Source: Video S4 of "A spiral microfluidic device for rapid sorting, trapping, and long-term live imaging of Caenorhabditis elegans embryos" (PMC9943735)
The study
The authors built a transparent PDMS-on-glass device with a spiral channel and 20 side cavities along its outer wall. It sorts C. elegans embryos from a mixed worm population and holds them in the cavities, so that they can be filmed while the surrounding fluid is controlled.

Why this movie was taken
It belongs to the test of how wild-type embryos fare in the device. After a title card, a single panel shows one embryo held in a side cavity; the printed label reads "3-fold stage in M9 buffer". Imaging is transmitted light (bright-field), with no fluorescent marker. The related still images were taken with a 20x objective at zero flow, at 23 °C; the same conditions and the wild-type genotype are likely here but not stated for this file. A clock is printed at lower left and reads 00:00:03:06 at the end, so about 3 s if the third field is seconds; the unit of the last field is not given. No scale bar; embryos are about 30 µm in diameter.

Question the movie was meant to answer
Over a few seconds, what activity, if any, can be seen in a trapped embryo at this stage, and where?

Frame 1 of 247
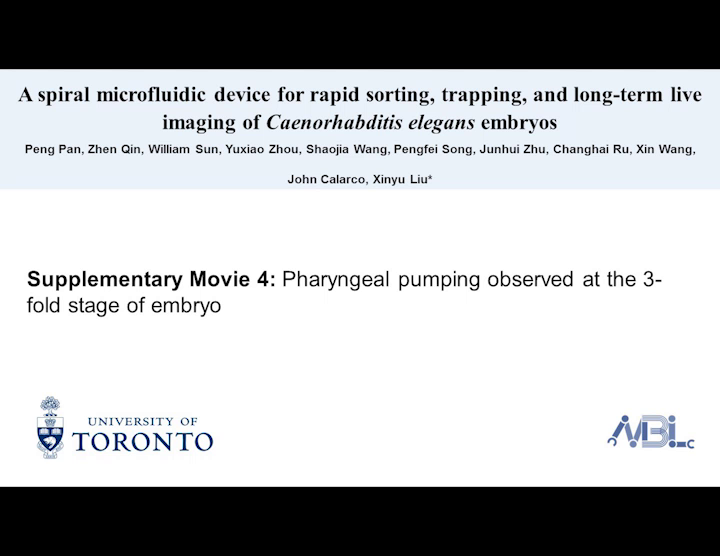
The system is a late C. elegans embryo, a nearly finished larva folded about three times inside its eggshell. In other work, epidermal actomyosin and body-wall muscle together stretch the embryo to this length, and the muscle keeps it rolling in the shell. Its feeding organ, the pharynx, is a muscular tube in the head: a corpus, a narrow isthmus and a terminal bulb carrying the cuticular grinder. Its myofilaments run radially, so contraction pulls the three-sided lumen open and relaxation closes it. In adults the muscle makes its own rhythm, but only while acetylcholine is released onto it tonically; silencing the whole nervous system stops pumping (PMC4791602). Cholinergic MC neurons speed the pumping and glutamatergic M3 neurons help end each contraction. Pumping is known to begin shortly before hatching, so seeing it would indicate that muscle, lumen and excitability are working.

The movie asks whether a trapped embryo in M9 shows such activity. M9 is a food-free salt buffer, so pumping here would not be feeding on bacteria. The test is whether motion is brief, repeated and confined to the pharynx, since whole-body rolling could also shift the head.

The embryo's state cannot be judged yet: this frame is only a title card, and its "pharyngeal pumping" is the authors' claim, still to be checked.

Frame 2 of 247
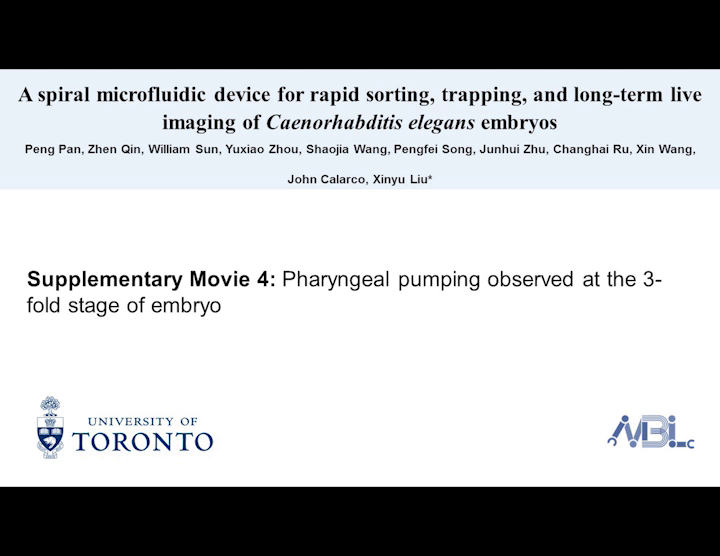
The embryo is still out of view: the title card is unchanged, so this interval says nothing about whether its pharynx, body-wall muscle or any other tissue is active. The lack of motion here must not be read as a quiet embryo, and the claim of pharyngeal pumping remains untested.

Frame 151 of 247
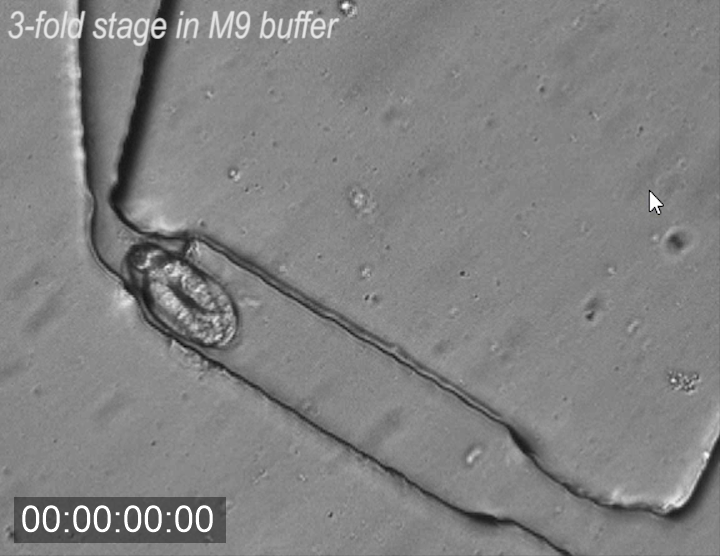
The embryo is now in view at clock zero, and its worm-shaped body is folded tightly inside what looks like an intact, smooth oval eggshell. Two granular body lengths lie side by side with a dark cleft between them: one fold rests against a side wall of the cavity, and the other faces the cavity's free width. They join in a bend at the end that points back along the cavity toward the spiral channel. A third, darker part of the body seems to cross the end wedged at the cavity's narrow inner end. This packing fits the printed 3-fold stage: the body has become much longer than a shell that does not lengthen, so it must double back. The coarse texture probably comes partly from gut granules and yolk in the intestinal cells, which scatter transmitted light.

The head cannot be identified with confidence, and no pharyngeal bulb or lumen is resolved. One still frame cannot show contraction, so this is the baseline: pumping should shift a small spot within one fold, whereas body-wall muscle should slide or roll whole folds.

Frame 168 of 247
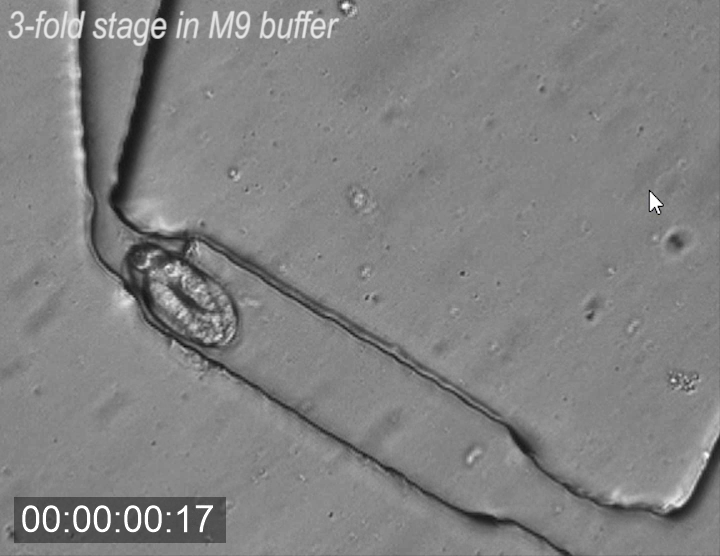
The embryo's body is creeping inside its shell. Granules in the fold that rests against the side wall slide together away from the bend, by roughly 0.2-0.3 µm if the shell is about 30 µm wide, while the other fold hardly moves and the shell and cavity walls stay fixed. One fold sliding within a fixed shell is tissue movement, not drift of the stage. It could be weak body-wall muscle activity, or passive settling after an earlier movement; nothing here separates these. There is no rolling and no large bend, so the movement is far smaller than a full movement bout. The clock advances one count per frame and fits 30 counts per second, so this interval is only about 0.6 s if playback is real time.

The dark body part at the wedged end stays in place, and its bright spots change no more than the shell edge does. No spot jumps away and returns, and no lumen opens and closes visibly, so nothing yet looks like a pharyngeal pump.

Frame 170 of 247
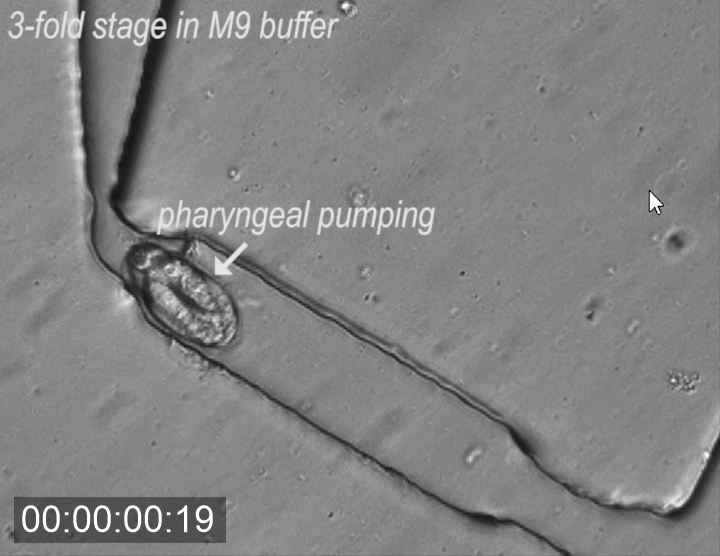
The embryo shows no muscle contraction over these two frames, about 0.07 s at real-time playback: the folds, the cleft and the granules keep their places. A single pump in larvae and adults lasts a fraction of a second, so this gap could fall between two pumps.

What is new is anatomical: the authors' arrow, labelled "pharyngeal pumping", points to the long fold facing the cavity's free width, not the one resting against the side wall. They evidently read the arrowed fold as containing the pharynx, or as the place where movement will show. The pharynx takes up roughly a third of a hatchling's length, so it could run along most of a fold and even round toward the wedged end.

No bulb, grinder or lumen can be made out beneath the arrow, so the identification rests on the label. Pumping should now appear as repeated twitching inside this fold while its outline and its neighbour stay still.

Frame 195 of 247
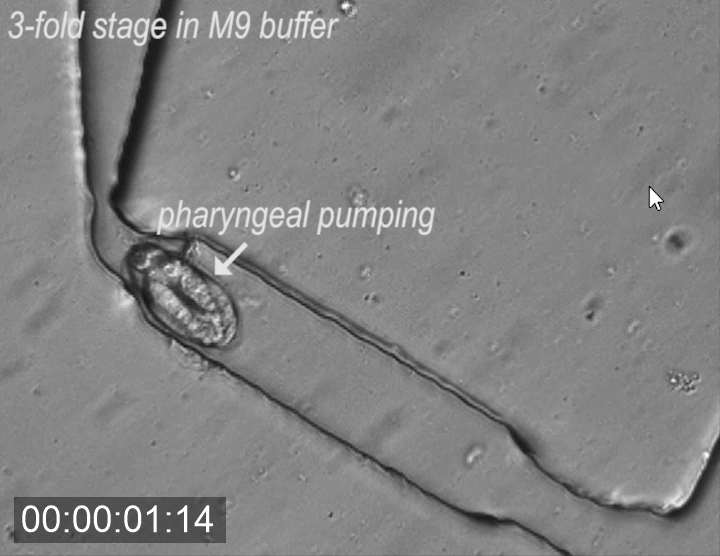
The embryo's muscle twitches once, inside the window of the "pharyngeal pumping" label. From about 1.1 s on the clock, a row of bright granules midway along the wall-side fold jerks roughly 0.6 µm toward the bend, peaks at about 1.27 s and is back by 1.4 s. In step with it, peaking about one frame earlier, a bright spot where the arrowed fold nears the wedged end dims and recovers, and the edges of the cleft flicker. The shell and cavity walls stay fixed, so this is the embryo's own contraction. At half height it lasts only 0.11-0.14 s.

That speed fits a pharyngeal pump: in adults in food-free saline, one pump lasts about 0.11 s by electrical recording (PMC2795780). Its place fits less well, because the largest jerk lies in the fold the authors did not arrow. The contracting organ may lie across both folds, or one contraction may tug on neighbouring tissue. A spontaneous body-wall twitch is the main alternative: embryos without synaptic transmission still make small movements in place (PMC9448323). No lumen is resolved to decide, and one twitch is not yet a rhythm.

Under it, the slow creep continues: the wall-side fold slides about 0.2 µm further from the bend, and the arrowed fold now slides about 0.1 µm toward it, as if the body were inching around the bend.

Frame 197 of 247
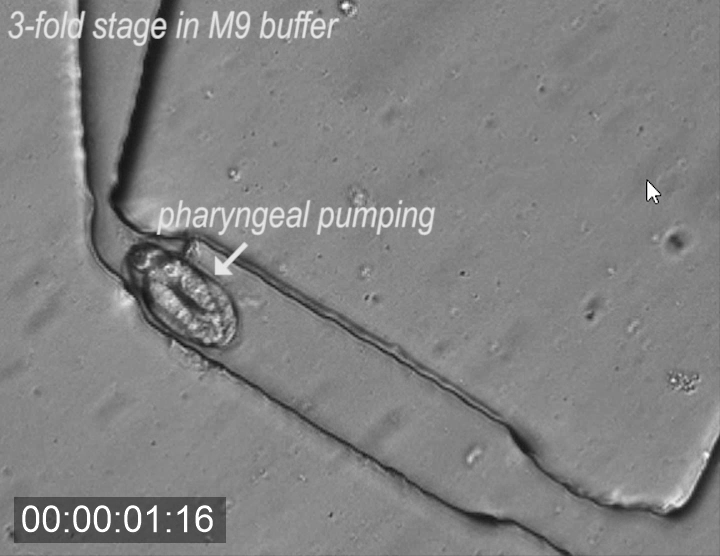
The embryo does nothing visible in these two frames, about 0.07 s at real-time playback. Its folds, the cleft and the wedged end stay put, and the granules that jerked a moment ago in the wall-side fold rest in place. No second twitch therefore follows at once. This says little about rhythm, because a single pump is followed by a rest: adults without food pump on average only about once in 2.7 s (PMC2795780).

The mouse pointer is moving, which suggests that this is a screen recording. The clock may then count recorded screen frames rather than camera exposures, so a slower camera could miss or blur a brief twitch, and a true pumping rate could not be read from it with confidence.

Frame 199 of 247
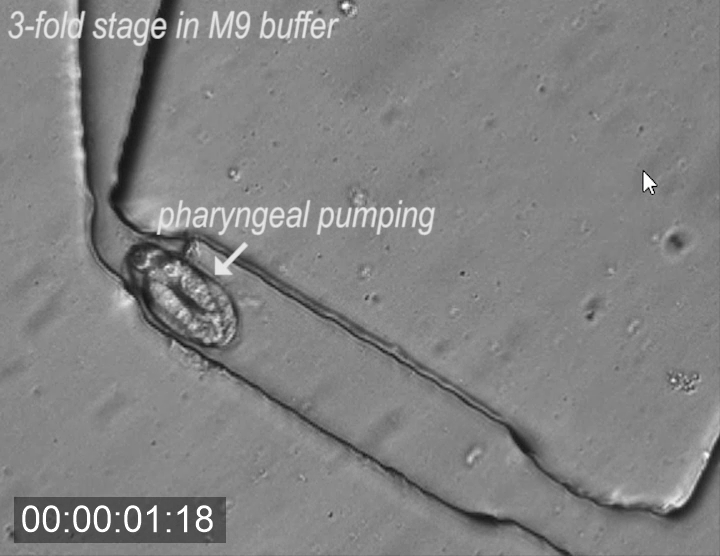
The embryo again shows no twitch over these two frames, about 0.07 s at real-time playback. The two folds, the cleft between them and the wedged end keep their places to the eye; any slow creep is too small to see over so short a time.

Body-wall muscle has therefore produced no rolling or large bend since the embryo came into view, about 1.6 s by the clock, only a fraction of a micrometre of sliding. That is compatible with a normal pause between bouts of movement. So short an added interval hardly changes the case for pharyngeal pumping, which rests on the single twitch seen under the label and on the authors' reading of it.

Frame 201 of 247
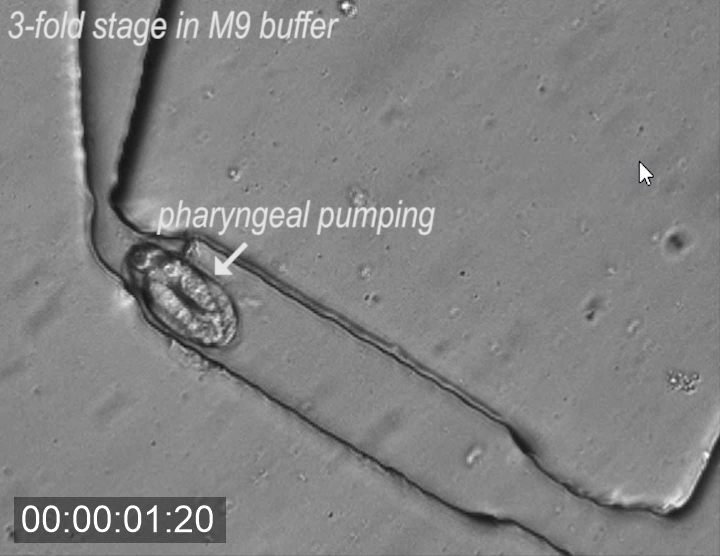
The embryo's muscles again produce no visible movement over these two frames, about 0.07 s at real-time playback. The folds, the cleft and the wedged end hold their places, and neither the arrowed fold nor the granules that twitched in its neighbour change beyond the flicker. The case for pumping is unchanged.

The shell itself also stays fixed against the cavity's narrow inner end, so the embryo is not being rocked. A wedged shell could stay put even in gentle flow, so this does not show that flow is zero, but it means that a shift of tissue inside the stationary shell can be credited to the embryo rather than to the shell moving.

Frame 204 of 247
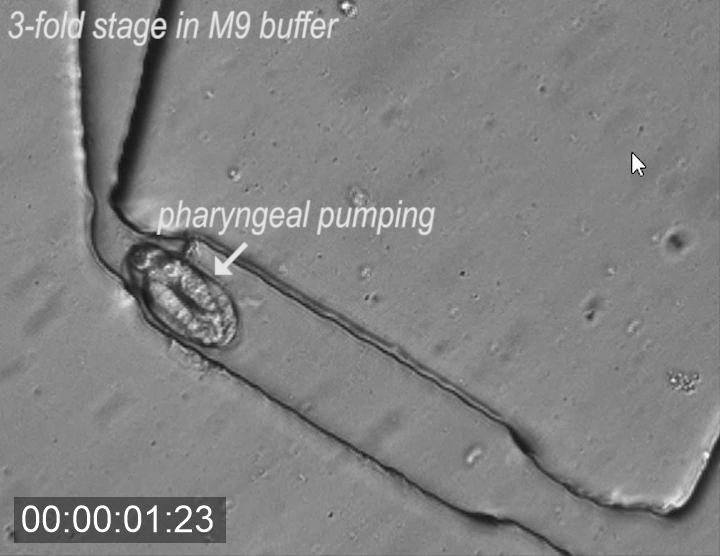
The embryo's muscles make no second twitch over another three frames, about 0.1 s at real-time playback. The folds keep their outlines, the cleft keeps its width, and the granules show no jump beyond the flicker. The slow creep goes on beneath this: since the twitch ended, the arrowed fold has slid some 0.05 µm more toward the bend and the wall-side fold slightly less the other way. Opposite sliding of two connected folds is what a body inching lengthwise around its bend would produce, whether from low muscle activity or from passive settling. Pharyngeal muscle may simply be resting between pumps, since an interval this short is far below the usual gap without food.

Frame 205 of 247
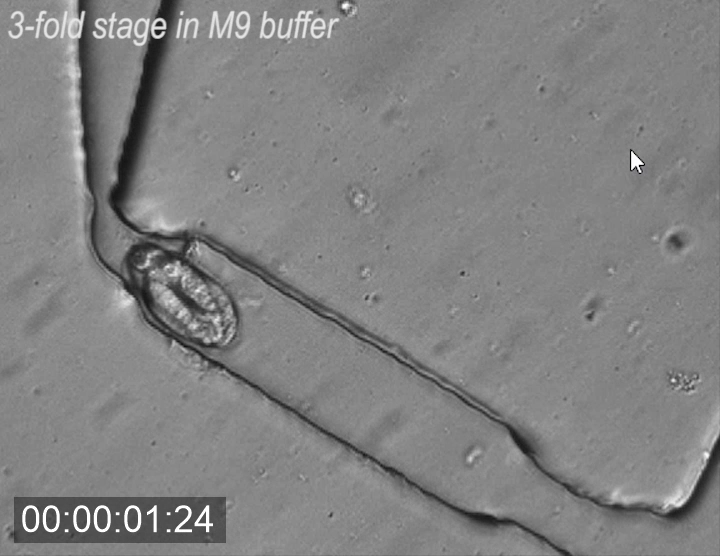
The embryo's muscles show no visible change over this single frame, about 0.03 s at real-time playback. The folds and the cleft keep their places, and the granules in the fold that had been arrowed match those of the frame before. In larvae and adults, a pharyngeal contraction and relaxation lasts several times longer than this, so one frame step could catch only a small part of a pump, if one were under way.

The authors' "pharyngeal pumping" label and arrow have now gone. Their removal is an edit and does not mean that the pharynx has stopped. If the label was meant to mark when pumping occurs as well as where, its window of just over a second held one brief twitch, near its middle, and no repeat. That timing makes the twitch the likely event the authors meant, although its largest movement lay in the neighbouring fold and no lumen was seen to open.

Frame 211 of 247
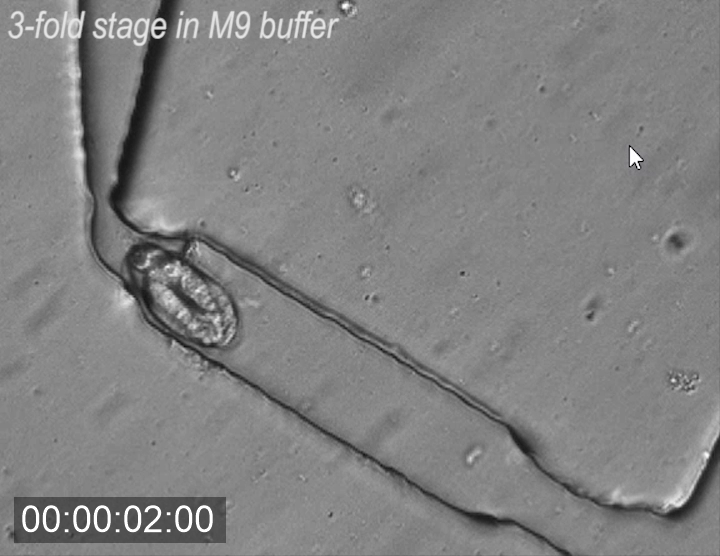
The embryo makes no further twitch over these six frames, about 0.2 s at real-time playback. The cleft and the bend keep their places, and the two folds creep past each other by only a few hundredths of a micrometre. There has been no rolling or large bend for 2 s by the clock. In other work, late embryos alternate bouts of movement with pauses, and a sleep-promoting neuron, RIS, drives some of these pauses (PMC9448323). This calm spell could be such a pause, but the movie cannot show what is holding the muscle back.

This interval tests pumping slightly better than the single-frame steps did. The earlier twitch rose and fell within about 0.3 s, with its fast phase shorter still, so a second one centred here should have been visible. None is seen, which argues against fast, regular pumping but not against a rest between pumps.

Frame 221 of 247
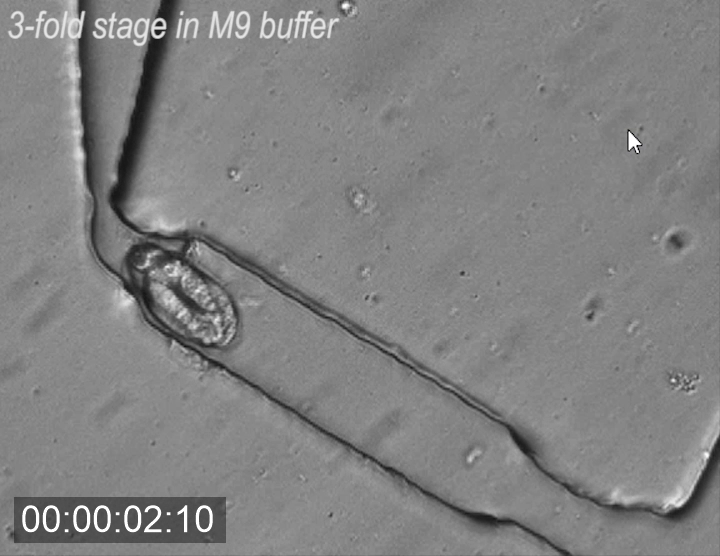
The embryo is at its stillest in these ten frames, about 0.33 s at real-time playback. Both folds, the cleft and the bend hold their places, and even the slow creep has almost stopped. Granules in the formerly arrowed fold, in its neighbour and at the wedged end show no shift that builds up and reverses beyond the flicker. This interval is long enough to hold a whole twitch like the earlier one, so none of that size occurred here; a weaker one, or a long rest between pumps, remains possible.

The 3-fold stage lasts for hours, and in other work its rhythmic pausing, about an hour before hatching, has a period of 25-50 s (PMC9448323). Two seconds with little motion would fit within one quiet spell, but cannot show whether neurons are holding the muscle back.

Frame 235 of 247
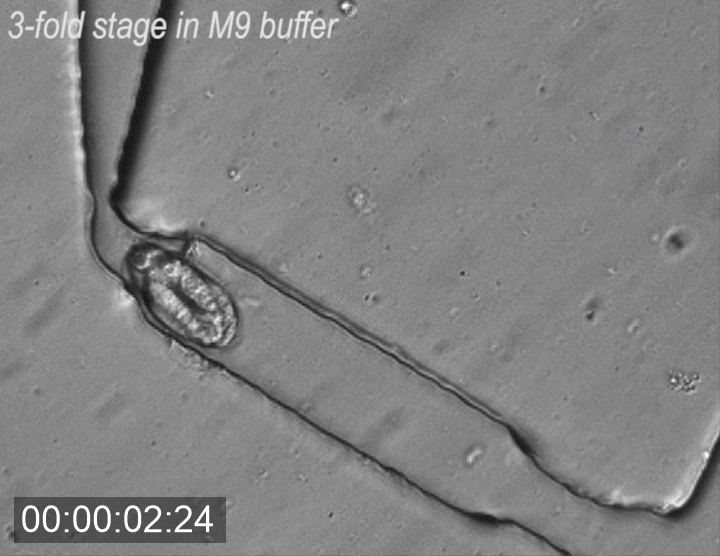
The embryo's body shifts slightly at the bend during these 14 frames, about 0.47 s at real-time playback. Between roughly 2.4 and 2.65 s by the clock, tissue in the bend and along the adjoining part of the formerly arrowed fold moves by about 0.2 µm inside the fixed shell and stays there. The rest of the body barely moves. Because it does not reverse, this differs from the earlier twitch and does not look like a pump; a small body-wall adjustment or passive settling is more likely. There is still no rolling.

No spot moves away and returns beyond the flicker, so no second twitch is added. That is not surprising: adults in food-free saline average about 0.37 pumps per second (PMC2795780), so only one or so would be expected in the whole clip at that rate, and an embryonic pharynx could be slower. The record argues against strong, fast pumping, while occasional contractions fit.

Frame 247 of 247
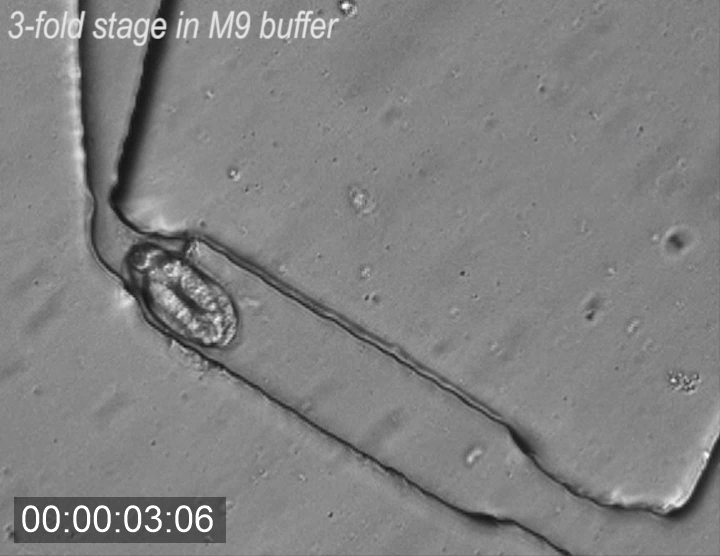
The embryo ends the clip quietly, with no twitch or large body-wall movement over these last 12 frames, about 0.4 s at real-time playback; the folds creep past each other by only about 0.05 µm. Across the whole 3.2 s on the clock the shell stays wedged and apparently intact and the body never rolls, but it is not motionless. The wall-side fold has slid roughly 0.3-0.7 µm away from the bend and the other fold about 0.4 µm toward it. Averaged over the clip, that is about 0.1-0.2 µm per second, below the 0.5 µm per second used elsewhere to define a pause (PMC9448323). It may be low muscle activity or passive settling.

The one clear muscle event remains the brief reversible twitch near 1.27 s. It shows that some muscle in this embryo can contract and relax. If the authors are right that this is pumping, the pharynx is already excitable and hatching may be near. A single twitch gives no rate, and its strongest movement lay outside the arrowed fold, so a longer, sharper view of the head would be needed to decide.

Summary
A late C. elegans embryo lies folded inside its shell. In other work, epidermal actomyosin and body-wall muscle stretch the body to this length, while the pharynx, a muscular tube in the head, becomes able to contract before hatching. Radial filaments pull its lumen open and relaxation closes it; in adults the muscle makes the rhythm while acetylcholine keeps it excitable, and motor neurons time it (PMC4791602).

A title card fills frames 1 to 150, and the embryo is in view from frame 151 (clock zero). Two granular folds lie beside a dark cleft, with another part apparently crossing the end wedged at the cavity's narrow inner end, which fits the 3-fold stage. The authors' pumping label, shown from frame 170 (0.63 s) to frame 204 (1.8 s), marks the fold facing the cavity's free width. Within that window, at about 1.1 to 1.4 s, the embryo makes one brief reversible twitch. Throughout, the two folds creep slowly in opposite directions, and at about 2.4 to 2.65 s the bend makes a small lasting shift. These times assume real-time playback.

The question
Yes, activity can be seen, but it is small. One twitch peaks near 1.27 s (frames 188 and 189) and lasts 0.11-0.14 s at half height. Granules midway along the wall-side fold jerk about 0.6 µm toward the bend and return, while a spot near the wedged end of the arrowed fold dims and recovers. The shell and walls do not move. The duration fits a pharyngeal pump (about 0.11 s in adults, PMC2795780), and the authors' label brackets it. The movie does not prove it was the pharynx: no lumen or bulb is resolved, the largest movement lies outside the arrowed fold, and a local body-wall twitch is possible. One event gives no pumping rate. Body-wall muscle makes no roll or large bend; the folds slide only 0.3-0.7 µm in 3.2 s.

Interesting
First, the twitch appears in both folds at once, and most strongly in the fold without the arrow. The pharynx may lie across or beneath both, or one contraction may tug on its neighbour. I am confident of the twitch but unsure of the muscle. The arrowed fold is also about as granular as its neighbour, although the pharynx usually lacks gut granules. A myo-2 promoter reporter for pharyngeal muscle, filmed with calcium imaging, would test it.

Second, the folds creep past each other as if the body were inching around its bend. This may be weak body-wall muscle activity, or passive settling after an earlier movement. I am confident of the sliding but cannot choose between causes. Filming trapped and free embryos for tens of minutes, with body-wall muscle calcium imaging, would separate them.

Third, the shell sits wedged against the cavity's narrow end yet looks intact and oval. It may bear the contact force and shield the embryo; this is a guess, since force was not measured. Comparing shell shape, movement, hatching time and survival in tight and loose cavities would test it.

